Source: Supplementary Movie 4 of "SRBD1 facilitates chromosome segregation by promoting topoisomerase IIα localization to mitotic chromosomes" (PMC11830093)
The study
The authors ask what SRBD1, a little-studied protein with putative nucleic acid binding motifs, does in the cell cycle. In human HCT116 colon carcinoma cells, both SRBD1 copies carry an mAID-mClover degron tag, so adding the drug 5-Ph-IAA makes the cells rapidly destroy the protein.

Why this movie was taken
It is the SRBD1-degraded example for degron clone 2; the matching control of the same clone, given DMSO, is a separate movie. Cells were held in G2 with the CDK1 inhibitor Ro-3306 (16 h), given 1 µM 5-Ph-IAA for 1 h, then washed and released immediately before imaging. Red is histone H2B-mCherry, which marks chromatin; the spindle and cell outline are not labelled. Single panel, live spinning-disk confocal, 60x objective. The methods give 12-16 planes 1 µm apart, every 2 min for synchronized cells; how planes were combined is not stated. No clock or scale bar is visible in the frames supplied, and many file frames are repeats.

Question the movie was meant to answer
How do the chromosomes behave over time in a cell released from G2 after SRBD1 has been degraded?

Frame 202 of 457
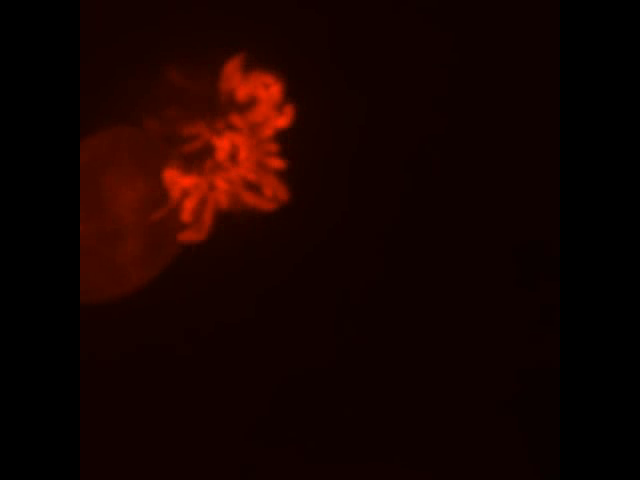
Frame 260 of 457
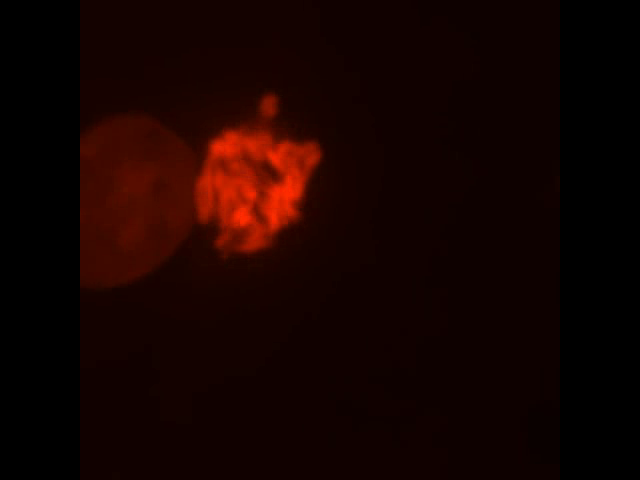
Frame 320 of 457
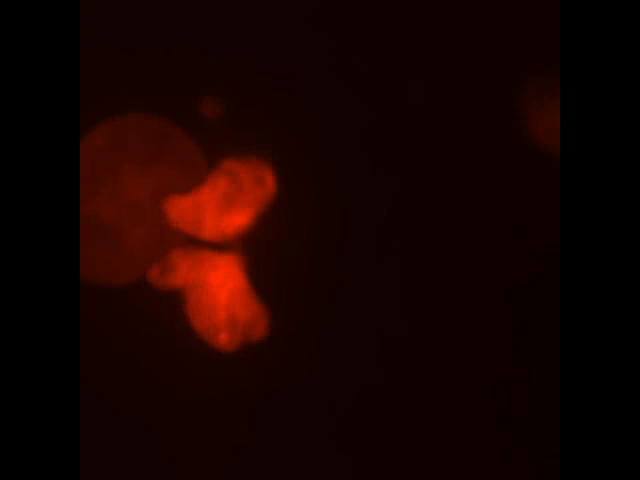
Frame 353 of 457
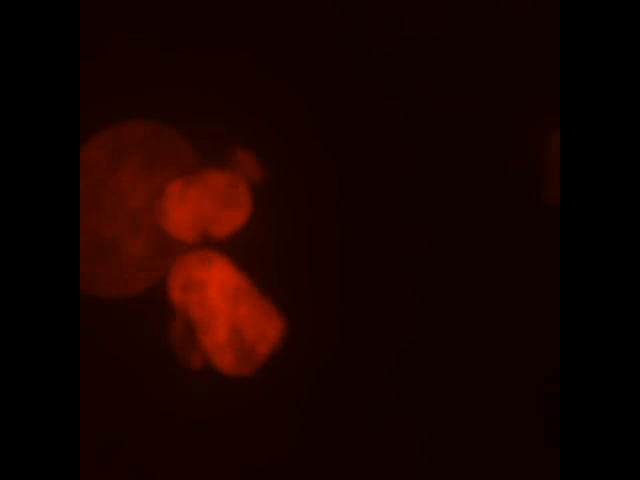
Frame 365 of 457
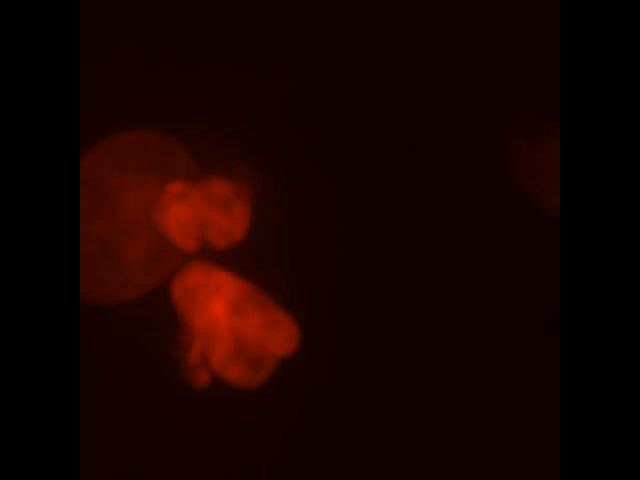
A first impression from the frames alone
Chromatin compacts in place for several steps before any poleward stretching, so anaphase chromosome packing seems uncoupled from sister separation. Seen: the ragged plate opens into a rounded mesh of finer strands (frame 248). It then closes into a denser, smoother, brighter mass in which individual rods can no longer be made out (frames 274-287), and only afterwards stretches with a filled middle (frame 300). About seven recorded steps (about 14 min at 2 min per image) pass between opening and clear stretching. My earlier notes record that the DMSO control shows two sets with a gap within about 4 min. Established: at mitotic exit chromosomes normally shorten further and cluster, usually after the sisters have moved apart. Inference: cohesin may have been cleaved and the exit programme (compaction, clustering) may have run on time while the sisters stayed entangled or linked, so chromosomes coalesced before being segregated. Coalescence could then make the linkage harder to resolve. The failure to separate is probably the paper's main result; the order, compaction first and stretching later, is the less expected part.

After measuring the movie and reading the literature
Anaphase starts, stalls, then chromatin clumps together
In this SRBD1-depleted cell the chromosome plate does begin to open toward the poles, stalls within a few minutes and only then merges into one dense mass that later pinches in two, a failed division the paper already describes, rather than chromatin packing before any pull.

The first reader saw a metaphase plate open into a mesh, close into a dense ball and only later stretch, and proposed that chromosomes packed before any poleward movement. The picture sequence is real; for this cell the stated order is not. What would prove the mechanism (cohesin, Cdk1, catenation, true volume) cannot be tested in these projected histone movies.

The movie holds one new image per six file frames. The plate opens at frames 244-250, is a mesh to about 262, a smooth bright ball at 280-286, and stretches from 292-298, 14-16 min after opening. Brightening (153 to 212) is not a gain change, because a neighbouring nucleus stays flat, though clipping limits precision.

The opening is itself the first poleward move. Along the plate normal the chromatin widens 73, 97, 102 px, then stalls near 100 px. The matched DMSO control starts alike, 66 to 95 px, but continues to 121 and 133 px as two sets part, and shows the same mesh one image earlier. Opening precedes smoothing in 3 of 4 degraded cells (Movies 3, 4, 8). The exception speaks against a general rule: in Movie 6 width stays at 106-112 px while the mass smooths and brightens, and the spindle shortens. All 4 of 4 degraded cells end in one coalesced mass; 0 of 2 controls do.

A modest point is left: packing can proceed without separation. Six images after the mesh, texture is 43% and 49% of its starting value in Movies 4 and 3, against 53% in the control, but 67% in Movie 8, so a normal pace holds in 2 of 3 cells. Projected area shrinks less than in the control, so 'compaction' here means smoothing and coalescence.

The paper already reports this: a very brief pull toward the poles, a quick abort, collapse, then decondensation. Supplementary Fig. 4 row i appears to show this very cell, with the mesh as anaphase initiation; Figs 4a-i, 5a-iii and 7a repeat it, and the peer-review reply repeats the brief pull. Timely exit despite failed disjunction is known after topoisomerase II loss in fly cells, while a counter-model says exit waits for separation.

Verdict: sequence confirmed, order misread for this cell, finding already in the source paper; low interest.

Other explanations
1. Smoothing precedes any poleward movement (first reader's order): contradicted in Movies 3, 4 and 8 and by the authors' panel order, which makes the mesh the initiation of anaphase; but Movie 6 is compatible with it. About 7% for Movie 4.
2. Viewing angle: plate tilt, or two separated sets stacked in z. The cell does tumble at frames 170-230, and tilt could add to the opening. Against: the same opening in Movies 3 and 8 and in the control just before separation; already separated sets would not give one hourglass. About 10%; only z-stacks could test it.
3. Primary anaphase spindle defect: poles come together in Movie 6, which, with no prior widening there, fits this about as well as entanglement. The paper does not exclude it but favours failed decatenation. About 20%; compatible with the sequence seen.
4. Display or overlap: neighbour intensity is flat, but clipping and blur in a thick ball may exaggerate the lower texture floor (about 0.04 against 0.063 in the control). Partial contributor, about 30%.

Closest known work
PMC11830093 (source; opened): same cell, same sequence. Left over: only a rough texture and width time course.
PMC2525683 (opened), the nearest independent paper: topoisomerase II loss in Drosophila S2 cells; sisters fail to disjoin, yet RAD21 and cyclin B proteolysis occurs and cells exit mitosis on time. Same principle, with the reporters missing here; differs in organism and in whole chromosomes moving to poles through syntelic attachment.
PMC7231051 (opened): human cells, mild topo II inhibition; more segregation errors, unchanged decondensation timing after segregation. Differs: partial block, chromosomes still segregate.
PMC11346515 (opened): cites maximal compaction by axial shortening in late anaphase (Mora-Bermudez 2007), but by volume EM finds constant density in early anaphase, then expansion; so brightness must not be read as density.
PMC6706241 (opened): counter-model, mitotic exit waits for chromosome separation.
PMC4686863 (abstract only): ICRF-193-treated PICH-null avian cells show non-disjunction and often abort cytokinesis.
PMC8786303 (abstract only): Ki-67 and chromosome clustering.

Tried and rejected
Fitted ellipse axes: orientation is unstable once the mass is round, so I used width along the metaphase-plate normal at three thresholds. Strand-orientation coherence: too weak (0.04-0.28). Integrated intensity as DNA content: rejected, rises with overlap and is clipped. Movie 8 from frame 344: mask merged with a neighbouring nucleus. Movies 5 and 6 measured at one red-channel threshold only, with protruding arms inflating width. My first-draft claim of a uniform near-normal packing pace: narrowed, because Movie 8 is slower. Plate shortening in Movie 8 is also weaker (155 to 134 px). Search: no other SRBD1 segregation study found.

